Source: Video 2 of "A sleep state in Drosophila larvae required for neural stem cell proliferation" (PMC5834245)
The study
The authors built the LarvaLodge, a multi-well silicone imaging device, to film single second-instar Drosophila melanogaster larvae for hours. They score activity by subtracting successive images and counting changed pixels, and ask what kind of behaviour larval inactivity is, what controls it and whether it matters for the developing nervous system.

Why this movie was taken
It is part of the basic description of larval behaviour in the device. One second-instar larva is shown in one rounded well (11 mm diameter, 3 mm deep) holding agar and sucrose covered with a thin layer of yeast paste. Imaging is dark-field under infrared light (850 nm), in greyscale; there is no fluorescent marker. Experiments were normally at 25°C in constant dark. Genotype is not stated for this movie, and no stimulus is mentioned. Frames were taken every 6 s and play at 6 per second (36x real time), so many file frames are repeats. No clock or scale bar is visible in the frames supplied; a second-instar larva is about 1.5 mm long and 0.35 mm wide.

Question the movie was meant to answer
How does the movement of a single larva vary over time in the well?

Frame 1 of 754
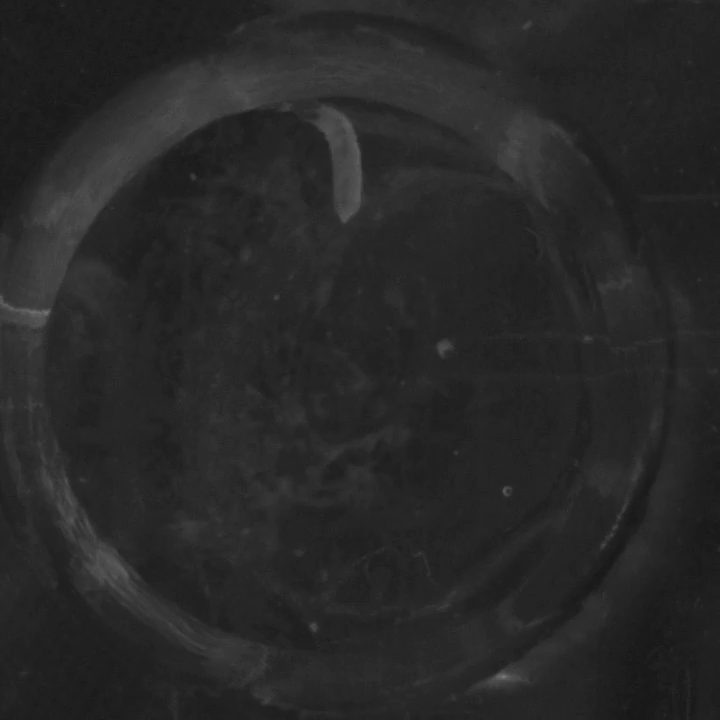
The system is a single second-instar *Drosophila* larva, a feeding and growing animal alone with its food. Its body wall is a segmented sheath of muscle around a fluid-filled cavity. From other work, circuits in the ventral nerve cord drive crawling by passing waves of contraction from segment to segment, usually tail to head, while asymmetric contraction of the anterior segments bends the head to steer. Mouth hooks rake in yeast, and brain and subesophageal circuits bias the animal toward crawling, feeding or stillness. The experiment asks how these outputs alternate over time. With constant dark and no stimulus mentioned, changes in activity should largely reflect internal state, though food and contact with the wall could also matter.

The larva now lies at the edge of the well, its body curved so that one end meets the wall and the other, evenly tapered end points into the yeast-covered arena. The wall-side end narrows to a thin, darker, translucent tip, as the extended head and mouthparts would, so it is most likely the head and the inward taper the tail; movement must confirm this. The pale body, visible by scattered infrared light, is bent mainly near the wall, as in a turn or a pause along the edge. One frame cannot separate crawling, feeding and rest, because posture alone does not report muscle activity.

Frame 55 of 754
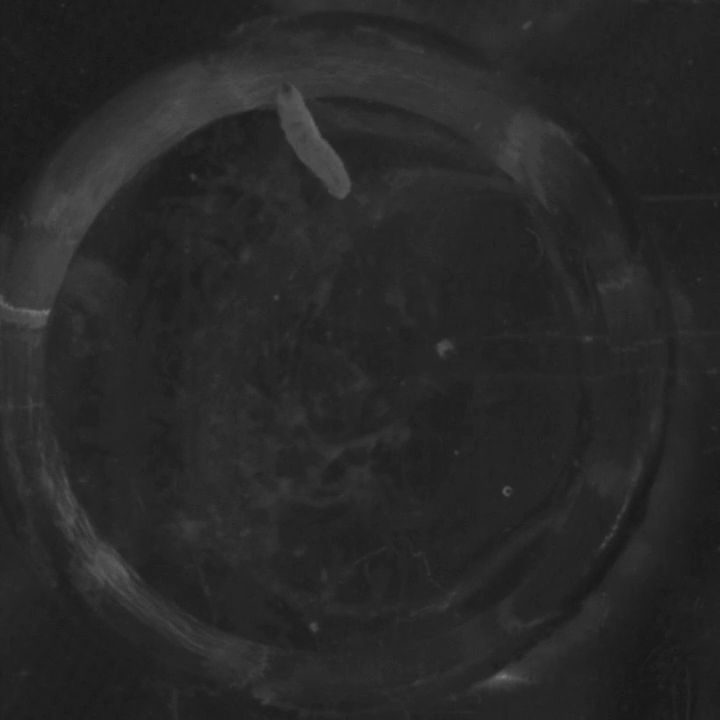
The larva is awake and active but stays local, repeatedly backing off the wall, sweeping its front end and moving up to the wall again. The wall-side end makes the large bends, first one way, then the other, and shows a dark spot at its tip, probably the mouth hooks and pharyngeal skeleton, which confirms it as the head.

The inward tail end retreats into the arena, returns, retreats again and comes back, ending close to the wall with little net travel. Unilateral contraction of anterior segments probably produces the head sweeps. From other work, reversed, head-to-tail waves drive backing, but single waves are not resolved here. Wall contact may trigger each retreat and reorientation, though probing for food is also possible. Image subtraction would score this as activity even though the larva barely relocates.

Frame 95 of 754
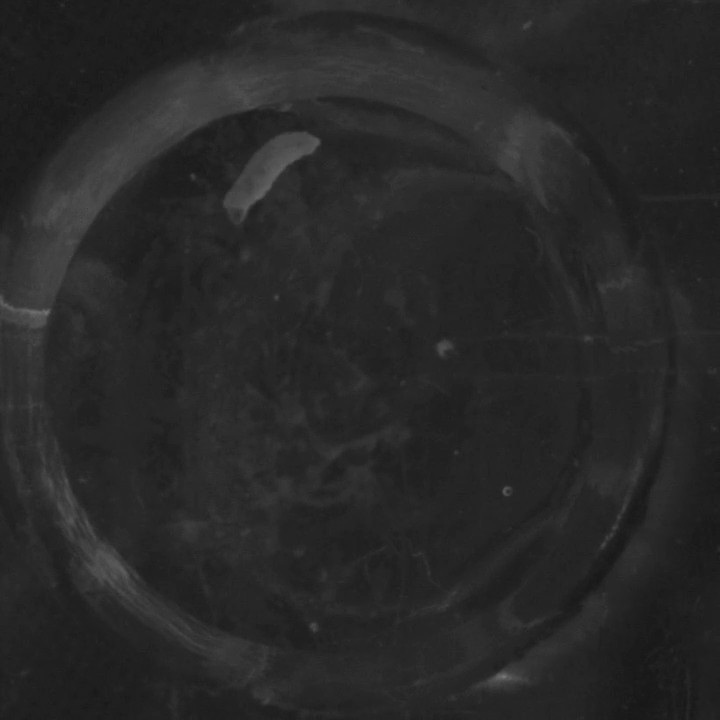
The larva turns away from the wall, then almost stops before steering into the arena. Its front end first folds sharply back from the wall, probably through stronger contraction of the anterior muscles on one side. The head then extends along the edge and the rear is drawn in behind it, so the bend ends up toward the tail. The dark-tipped end leads throughout, which strengthens its identification as the head.

The trunk then holds its curve nearly in place for about 18 s while the head shortens and lengthens slightly. This could be a brief pause with probing, or local feeding, in which mouth-hook and pharyngeal muscles work without crawling waves, but the hooks are not resolved. The continued small head movements argue against rest. Brevity alone does not, since LarvaLodge work scores sleep as zero image change between successive 6 s images (PMC11262794). Finally the larva straightens and swings round, its head now facing the food and its tail nearest the wall.

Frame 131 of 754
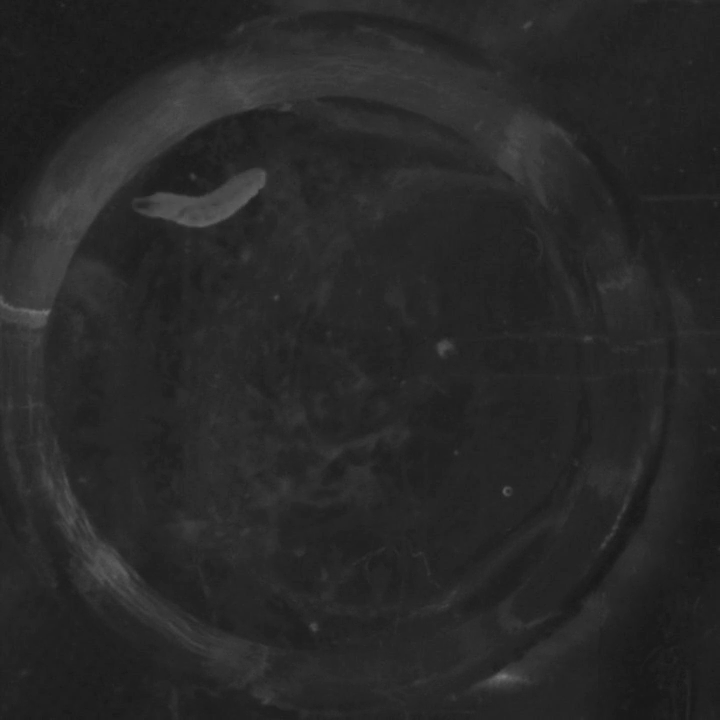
The larva is moving forward slowly in short advances, head leading, and then steers back toward the wall. The head swings slightly from side to side while the trunk keeps its heading. The front then stretches into a thin, dark-tipped cone, shortens as it bends sharply wallward, and extends again along the new heading. The tail follows by only about half a body length, leaving the mid-body curved. The turn into the arena noted earlier therefore did not become a run across the food.

Anterior muscles squeezing body fluid forward probably lengthen the head, and stronger contraction on one side probably makes the bend. From other work, crawling waves take about a second, so images 6 s apart cannot follow them. Slow progress with repeated head extension fits foraging through yeast, as mouth hooks can both rake food and pull the body forward, but swallowing is not visible. Slow exploratory crawling would look similar. Either way, the larva is active, not resting.

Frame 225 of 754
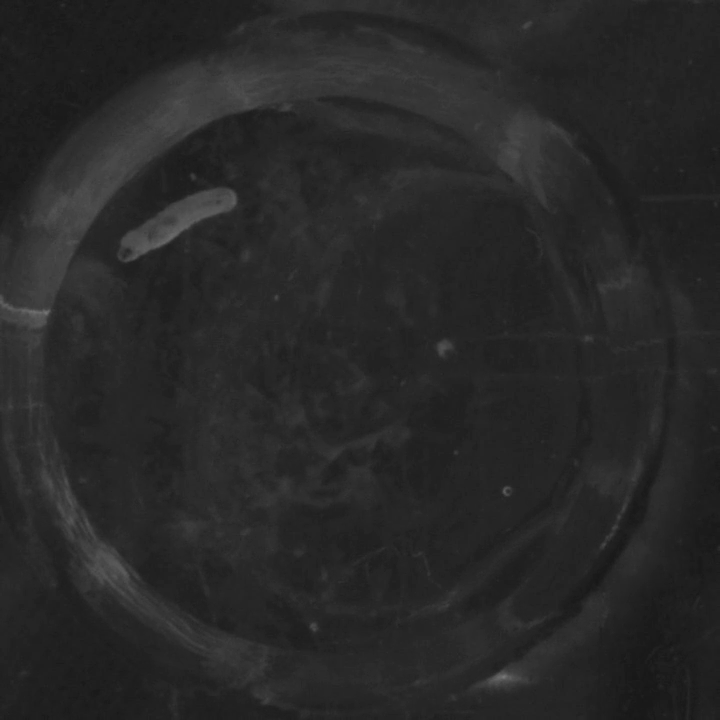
The larva ends a bout of wall probing by steering away, then becomes nearly still. Its head first reaches the wall and stretches into a thin cone while the body curls behind it. The head then folds sharply to the opposite side, swings back to stretch straight ahead, and bends arena-side again before the trunk settles along the new heading, roughly parallel to the wall. Anterior muscles on the two sides probably contract in turn, and mechanosensory input from the wall could have prompted the switch, though spontaneous head casting would look similar.

After the turn, the larva draws its head in slightly, and its tail end then rounds up as the last clear movement. By the end of the interval head and trunk have held position for about 40 s, and nothing measurable has moved for the last 12 s or so. Crawling has stopped, and the large head sweeps of active bouts are missing. This looks like the start of a rest bout. Feeding in place is less likely, because this study's feeding movie shows pumping and sweeping head strokes at almost every imaging step. LarvaLodge work would score such zero-change intervals as sleep (PMC11262794), but movement alone cannot separate sleep from quiet wakefulness without testing responsiveness.

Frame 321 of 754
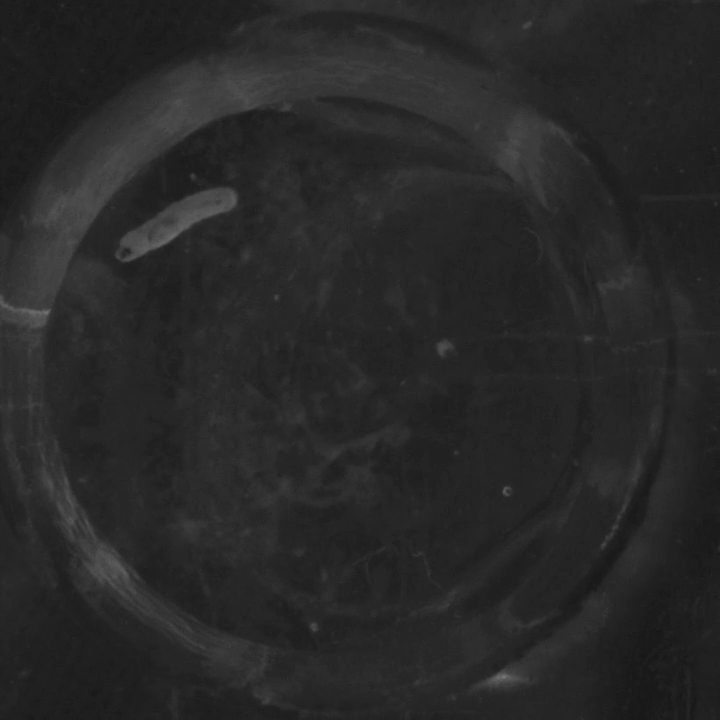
The larva stays quiescent, so the stop that began after it steered off the wall has become a sustained bout of inactivity. Its tail and trunk hold the same place and gentle curve throughout, and its head makes no casts. Crawling and steering circuits are therefore probably delivering little patterned output to the body-wall muscles, while resting tone and fluid pressure keep the body's shape.

The head tip shifts only very slightly, and faint dark marks inside the body change a little. Gut movement or small pharyngeal movements could explain this, though these changes are near the limit of what can be read here. From other work, feeding larvae make rapid, repeated mouth-hook strokes, which would be expected to jostle the head between images. Its steadiness makes feeding in place less likely, without excluding it.

The larva still lies on food with no visible disturbance, so an internal switch toward rest is plausible. Calling it sleep would require evidence of rapid reversibility, reduced responsiveness and rebound after deprivation.

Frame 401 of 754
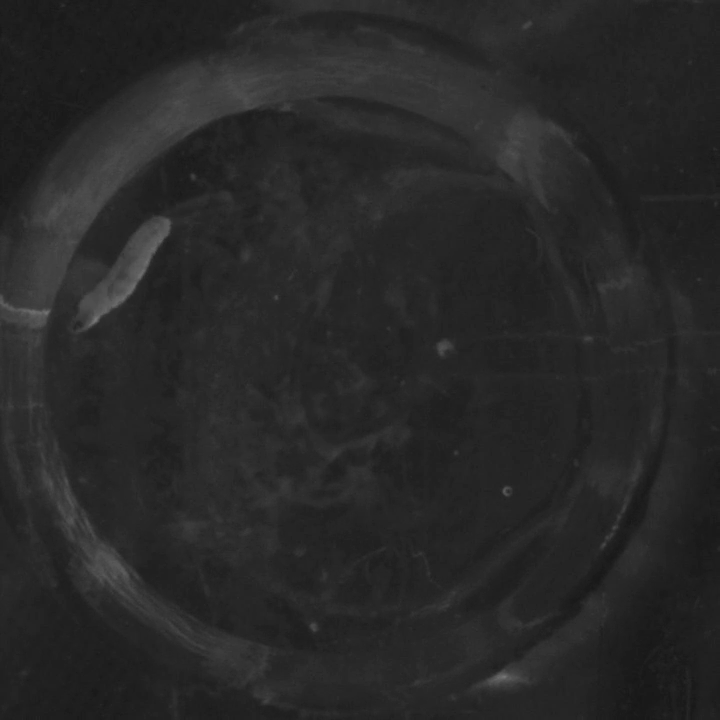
The larva ends its quiet bout without visible disturbance and resumes movement at both ends of the body almost together. After about 20 s more stillness, the head tip begins to stretch forward and, within the same one or two imaging steps, the tail starts to creep up behind it, moving about 0.2 body length over the next few images. The tail then anchors while the head draws in blunt, holds for about 12 s, pushes out and withdraws again. The front bends away from the wall, the trunk arches behind it, and the larva straightens back toward the wall and advances with the tail following by nearly half a body length, leaving a faint track in the food.

A first crawling wave or two was therefore probably produced right at the restart, followed by a spell of mainly anterior activity before crawling resumed. At one image per 6 s the order of head and tail recruitment cannot be told. The head strokes could be feeding or probing. The trigger may be internal, such as hunger or a fading rest drive, though an unseen cue is possible.

This recovery shows that the stillness was reversible and argues against injury or lasting paralysis. It fits a rest bout, but spontaneous resumption does not test responsiveness.

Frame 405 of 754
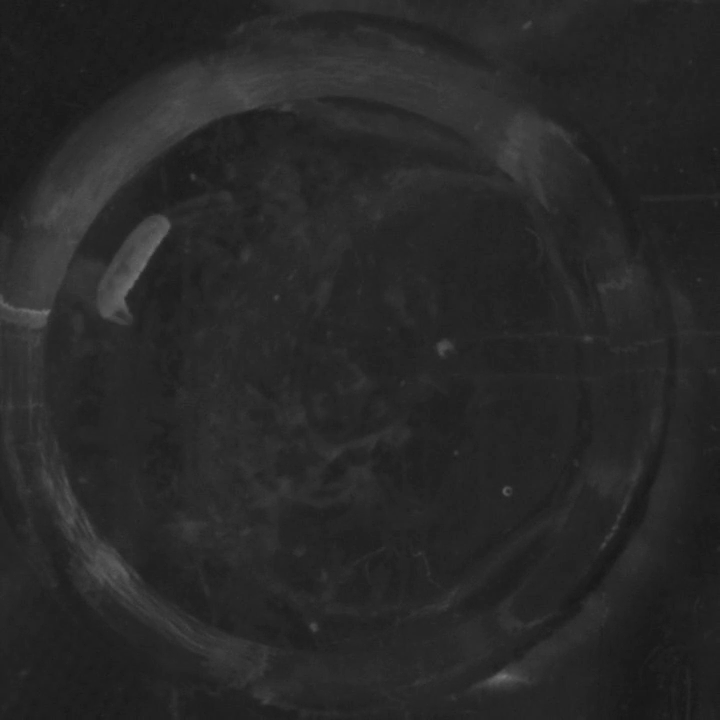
The larva breaks off its advance along the wall and steers back toward the food, within what is probably a single 6 s imaging step. Its head, which had been stretched toward the wall, is drawn back and folded sharply to the arena side, with the dark mouthparts now pointing inward. The trunk is shorter and thicker while the tail has hardly moved, so this is a retraction and turn of the front end over an anchored rear, not backward crawling.

Longitudinal muscles probably shortened the anterior segments, pushing body fluid back into the trunk, with stronger contraction on the arena side making the bend. Nearness to the wall may have triggered the withdrawal through touch-sensitive neurons in the head, but a spontaneous head cast would look the same. Such a large, fast bend shows that steering circuits are fully engaged again after the quiet bout. Image subtraction would score it as activity despite almost no travel.

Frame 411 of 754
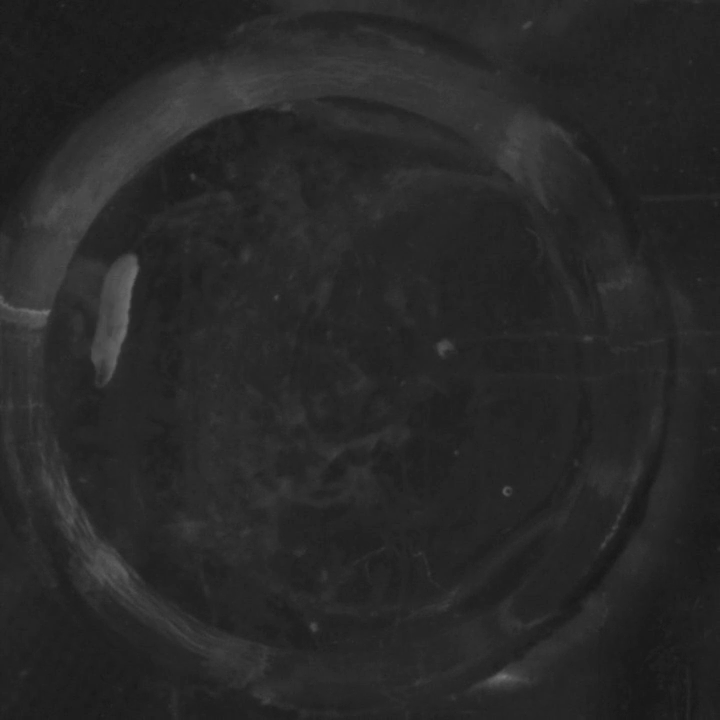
The larva converts the sharp head bend into forward crawling beside the wall. Its head swings back out of the inward fold and extends ahead, the trunk straightens and narrows, and the tail advances by roughly a third of a body length. The whole body has therefore moved, not just the anterior segments. The new heading is only slightly more inward than before and runs nearly parallel to the wall, so the steer toward the food noted at frame 405 was mostly a head cast that produced a small course correction.

The arena-side anterior muscles probably relaxed, letting body fluid re-extend the head, while tail-to-head contraction waves carried the rear forward. The file frames span only one or two imaging steps, so the waves themselves are not resolved. Touch from the wall could guide this edge-following, though spontaneous steering remains possible. Travel of this size shows that crawling circuits, as well as steering circuits, are fully active after the quiet bout.

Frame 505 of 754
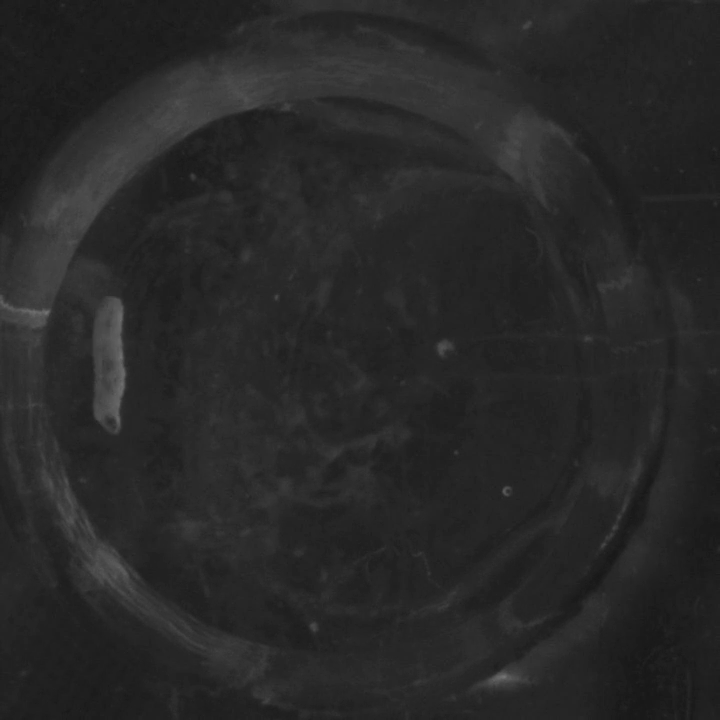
The larva stops crawling soon after its advance along the wall and enters a second quiet bout, broken by one movement of the head. It first bends wallward, withdraws its head, then moves forward by roughly 0.3 body length and straightens alongside the wall. For about the next 80 s the tail and trunk stay almost fixed. The dark-tipped head is nearly still at first, pushes out once, draws in to a blunt end, creeps partly back out over some 20 s, and is then motionless for about 20 s. Only at the end does it extend with a tilt toward the arena as the tail end rounds up.

Crawling waves have therefore stopped, and anterior and pharyngeal muscles are probably nearly silent apart from the single extension and withdrawal. This fits rest with a postural change better than feeding in place. In this study's feeding movie, pumping and sweeping head strokes alter the image at almost every step, whereas in its quiescence movie an otherwise still larva withdraws its head once and then stays still, much as here. A dark patch inside the trunk, probably gut contents, keeps its place. Slow mouthpart movements too small to resolve, and quiet wakefulness, remain possible, and responsiveness is not tested. Image subtraction would score little or no activity for most of this pause.

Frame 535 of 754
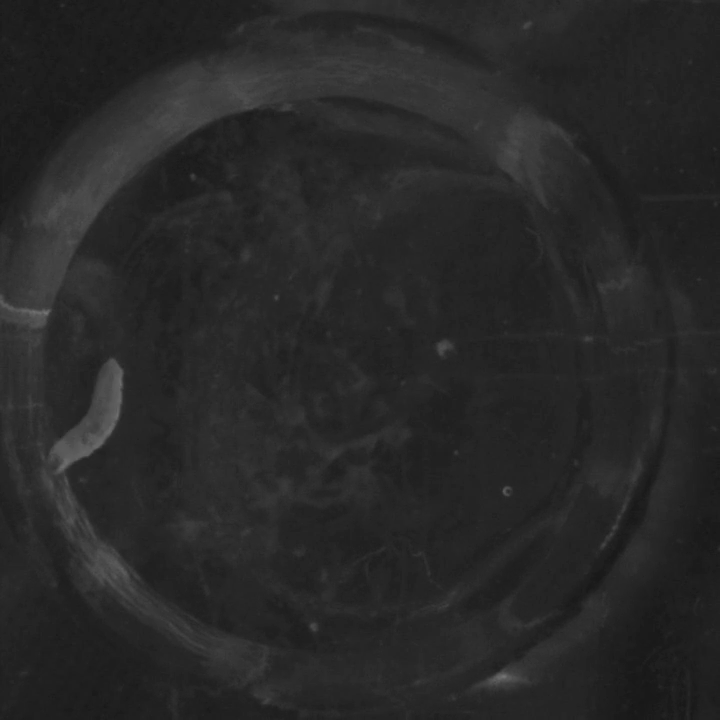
The larva ends its stationary pause and crawls forward again, then casts its head to both sides before steering into the wall. Movement resumes at once: the head re-extends into a dark-tipped cone and the tail follows in three advances, together about 0.4 body length, the last the largest. The rounded tail end also becomes tapered again. The whole body is therefore being carried forward, probably by tail-to-head contraction waves, though single waves are not resolved.

Forward progress then stops with the tail in place. The head tilts slightly toward the wall, next swings well over to the arena side so that the front of the trunk bends with it, and then swings back across to the wall, bringing the mouthparts to it while the tail creeps forward. Anterior muscles on opposite sides probably contract in turn, the last contraction recruiting the trunk as well.

The turning starts before the head visibly reaches the wall, so wall touch probably did not trigger it. Two-sided casting fits sampling of the surroundings before a heading is chosen, with attraction to edges or an unseen food cue possible. The prompt return to crawling and casting shows that the preceding pause was readily reversible, as rest would be, though no stimulus tested this.

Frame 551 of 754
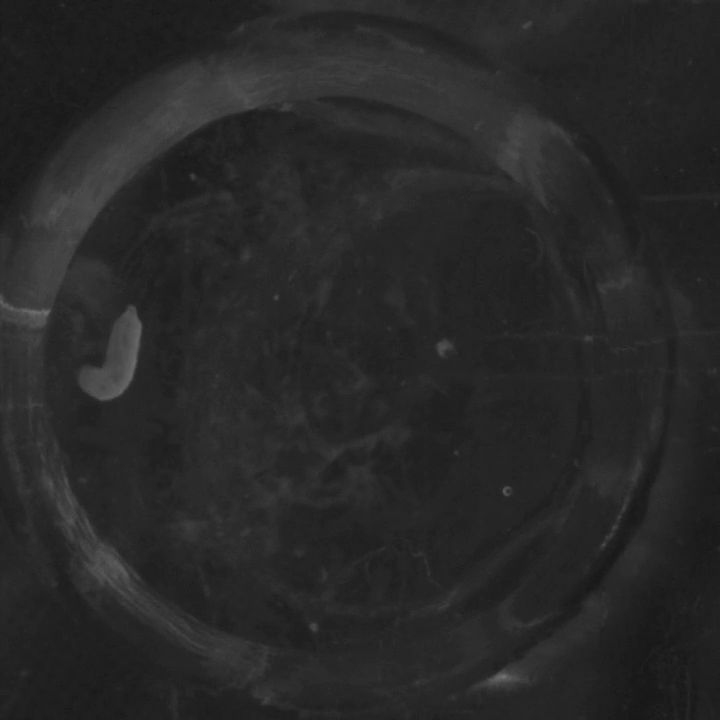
The larva breaks off its contact with the wall and backs away, folding its head to the wall side as it goes. At first the tail hardly moves while the dark-tipped head stays at the wall, then narrows and slides a short way along it, as in probing or mouth-hook raking. The retreat then comes abruptly, probably within one 6 s imaging step. The tail moves back by nearly half a body length, and the blunt, apparently retracted head ends hooked beside the trunk.

Because the tail itself moved, this is whole-body backing, unlike the front-end withdrawal over an anchored rear at frame 405. Head-to-tail contraction waves probably drove it, while stronger contraction of wall-side anterior muscles sharpened the existing bend. Retreat after sustained contact makes touch-evoked backing plausible, through sensory neurons in the head, but a spontaneous reversal would look the same. The tight fold may begin a reorientation along the wall, though no new heading is established yet.

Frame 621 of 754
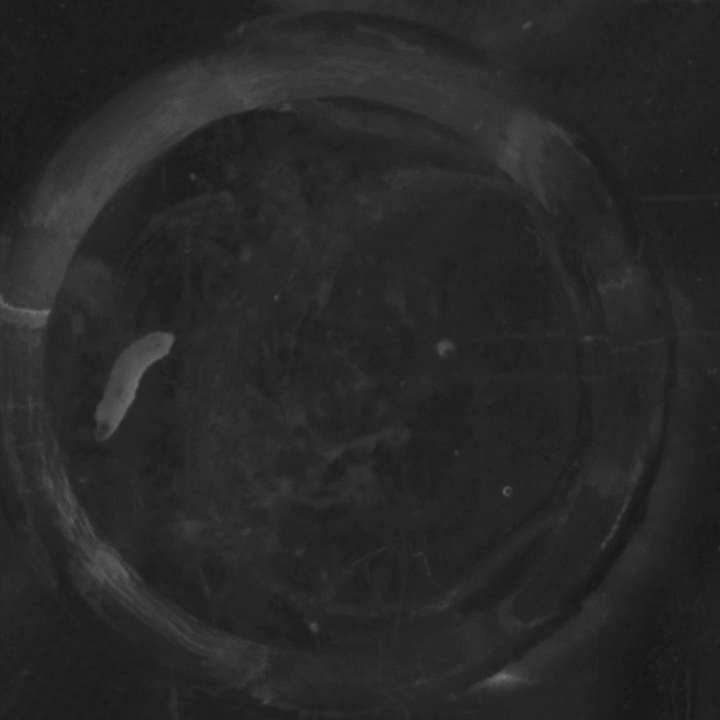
The larva probes the wall repeatedly, then backs off it and swings round to face along the edge, still angled somewhat toward the wall. The dark-tipped head first re-extends from its fold to the wall, then retracts and curls tightly back toward the tail, where the body holds its hooked posture for about 20 s with only small head movements. It then stretches to the wall, curls back once more, and stretches to the wall again farther along, narrowing to a thin cone. During this the tail creeps only slightly, so anterior segments do most of the work.

The change of course comes in two abrupt steps. First the tail is displaced inward by about 0.4 body length as the hooked body opens out, leaving the head pointing at the wall but drawn back from it. After a brief hold, the head then swings across to the opposite side. Head-to-tail waves probably drove the backing and a switch of anterior contraction from one side to the other the swing, though the waves are not resolved. Wall contact may have prompted this, as may spontaneous casting.

The fold at frame 551 therefore led to renewed probing, not directly to the final heading. Apart from the short hooked hold, the larva is plainly active, despite little net travel.

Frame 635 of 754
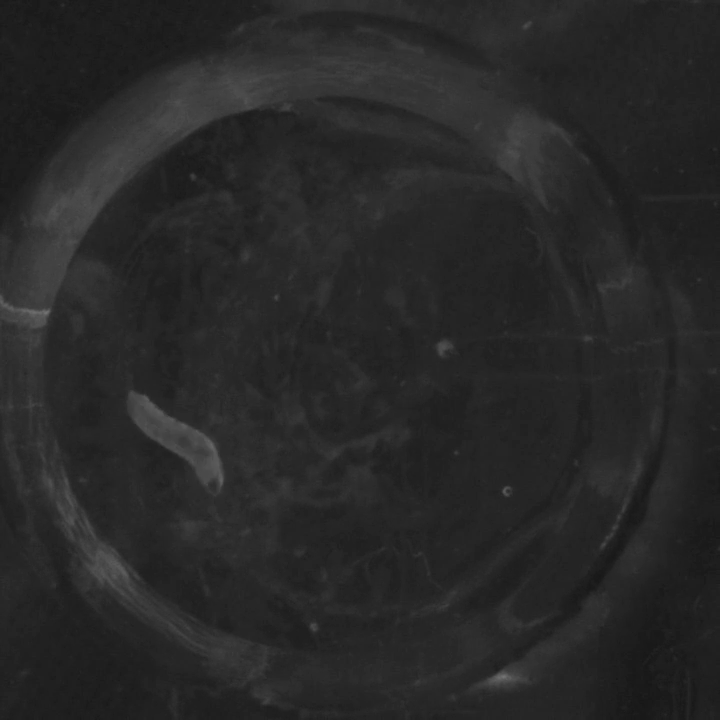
The larva leaves the wall region and crawls into the food, turning a large head cast into a new heading. The dark-tipped head first folds sharply to the arena side, curling the body into a C while the tail stays nearly in place. The C then opens as the front extends inward. The trunk straightens, and the tail advances by nearly half a body length along the new course. The trunk's heading has swung by roughly 70°, from angled toward the wall to angled into the arena.

Arena-side anterior muscles probably contracted for the turn, then relaxed as forward waves carried the rear along, though the few imaging steps here cannot resolve those waves. Unlike the cast at frame 405, this one redirects the whole body. The head ends bent the opposite way, back toward the wall side, so steering continues during travel. The wall may have prompted the turn, but the head was not touching it, so spontaneous exploration or food cues are equally plausible.

